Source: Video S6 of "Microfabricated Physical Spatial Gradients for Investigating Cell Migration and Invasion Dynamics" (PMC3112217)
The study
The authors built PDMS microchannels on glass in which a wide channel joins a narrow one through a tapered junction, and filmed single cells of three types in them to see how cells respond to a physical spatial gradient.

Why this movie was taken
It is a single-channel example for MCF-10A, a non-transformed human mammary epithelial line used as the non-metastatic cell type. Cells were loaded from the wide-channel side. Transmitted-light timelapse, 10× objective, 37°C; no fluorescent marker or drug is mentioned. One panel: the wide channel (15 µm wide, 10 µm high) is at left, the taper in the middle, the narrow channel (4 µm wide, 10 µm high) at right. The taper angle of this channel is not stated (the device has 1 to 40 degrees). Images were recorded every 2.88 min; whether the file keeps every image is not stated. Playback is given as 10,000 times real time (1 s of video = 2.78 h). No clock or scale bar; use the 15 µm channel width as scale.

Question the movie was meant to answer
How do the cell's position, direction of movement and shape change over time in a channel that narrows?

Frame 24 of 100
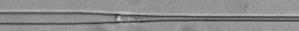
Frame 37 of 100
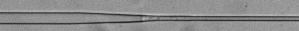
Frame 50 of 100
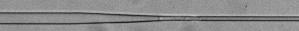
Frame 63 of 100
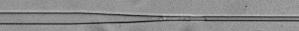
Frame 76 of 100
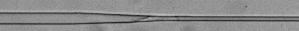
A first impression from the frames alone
The turn comes just after the whole body has entered the narrow segment, not during the squeeze. The frames show net inward movement through the taper, even with the cell's two ends in different widths. Both ends then stall around frames 54-58, within a few frames of the rear clearing the taper, and move outward from about frame 59. If a stiff nucleus were simply blocked, the stall should come earlier, while the body is being forced in. My inference is that complete, uniform confinement, maximal elongation, or loss of a width difference between front and rear could weaken polarity and allow a reset. One cell cannot exclude a spontaneous turn at this point.

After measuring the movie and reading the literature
Cell turns while straddling a small channel step
One breast epithelial cell squeezed into a narrowing channel, stopped and backed out, but at the turn its body lay across a small second step in the channel wall, so this single case does not show that full, even confinement made it turn.

The proposed cause cannot be tested here: there is one turning cell in this movie, no nuclear or polarity label, and no straight narrow control. What can be checked is where and when the cell turned, and whether other cells do the same.

Seen, in 1 of 1 cell: an MCF-10A cell crawls into a narrowing channel, stretches from about 40 to 65 um, stops and crawls out. The kymograph is one clean V without drift or splice. The rear clears the visible taper at frame 49; rear and front reverse at frames 56 and 57, about 20 minutes later if every frame was kept. The reader's timing is right.

The geometry is less simple than the reader assumed. A fixed wall step lies about 47 um beyond the visible kink, in all three empty windows measured. At the turn the cell lay across it, rear about 39 um short and front about 26 um past, with the edge of a dense internal band within about 2 px of it. This may be the designed start of the small channel: 21 of 21 channels in Video S2 and the paper's Fig 2A show a common step. Evidence against: the step was not resolved in the gradual tapers of S1 or in S5, the stretch before it is nearly uniform, and the fitted taper should already have reached its final width near x=169. The safe statement is that this cell was not in one uniform channel when it turned.

Other movies give no clear repeat. Of 8 other turns read by eye, at least 5 came before full entry and one about 70 frames after it; two MDA-MB-231 turns in S2 might resemble this one, but one of those has a neighbour just ahead. Both MCF-10A tracks that moved on into the narrow channel kept going, one after a pause of about 50 frames.

Best explanation: ordinary, largely stochastic repolarization during slow entry (about 60%). Against it, the stop is rather abrupt. A nucleus meeting the step is about 20%, a uniform-confinement reset about 12%.

Turning after complete entry was already a named category in Rolli 2010. The source paper shows what appears to be this cell in Fig 3A, reports that half of 10 low-gradient MCF-10A cells repolarize, and plots a similar velocity profile for another cell in Fig 5D. What remains is a caution about taking the visible kink as the channel entrance in this recording.

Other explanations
1) The dense body (possible nucleus) meeting the small step triggers the turn: about 20%. For: edge within about 2 px of x=191 at frames 54-58, 1 of 1 cell. Against: tiny step, no label, the band moves with the whole cell and does not pile up; not tested in any other cell.
2) Complete uniform confinement or loss of a front-rear width difference resets polarity (the reader's idea): about 12%. For: the turn is about 7 frames after the rear clears the kink; the stretch x=165-190 is nearly uniform; 2 of 8 other turns might be similar. Against: front and rear were on opposite sides of a step; at least 5 of 8 turns precede full entry; S5 is inside from about frame 125, pauses at about frames 150-200 and continues inward (by eye; automatic edges failed there).
3) Flow or pressure: about 5%. The shape change and a new leading tip on exit (frames 76-91) suggest active crawling; no tracer.
4) Imaging artefact, drift or splice: under 3%.

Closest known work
Nearest: PMC2806915 (Rolli 2010, passages opened): names 'invasive' cells that completely enter a channel and then stop or turn around (19% of untreated Panc-1). Same class of behaviour; differs in cell type, 7 um straight channels, no taper. Left as new: only the frame timing and the wall step in this one recording.
PMC3112217 (source, opened): repolarization and its slow-then-fast velocity profile; no alignment to rear entry.
PMC11338266 (passages): nuclear confinement slows the entry phase in hydrogel channels; reverse moves follow full crossing.
PMC12392504 (passages): MCF10A bistable between two basins with noise-induced hops; adhesive 2D patterns, model.
PMC11495937 (abstract only, a check, not opened): confined cells reverse under fluid force.

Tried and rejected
Drift, splice or focus as the cause of the V: rejected. The step as an optical effect of the cell: rejected, present in 3 of 3 empty windows. 'A common step in every channel of the device': narrowed to 21 of 21 S2 channels and Fig 2A; not resolved in S1's gradual tapers or S5. 'The cell never entered the designed small channel': narrowed to 'it lay across a second wall step'. S5 as a replicate of S1: rejected, same trajectory. Automatic S5 edges: failed in the narrow part, so its pause and continuation rest on the kymograph. S2: low contrast, changes near frames 176 and 346, several cells at y=348, cells poorly seen in direct frames. S3: poor test, out-of-focus objects. No reversal rate was estimated.

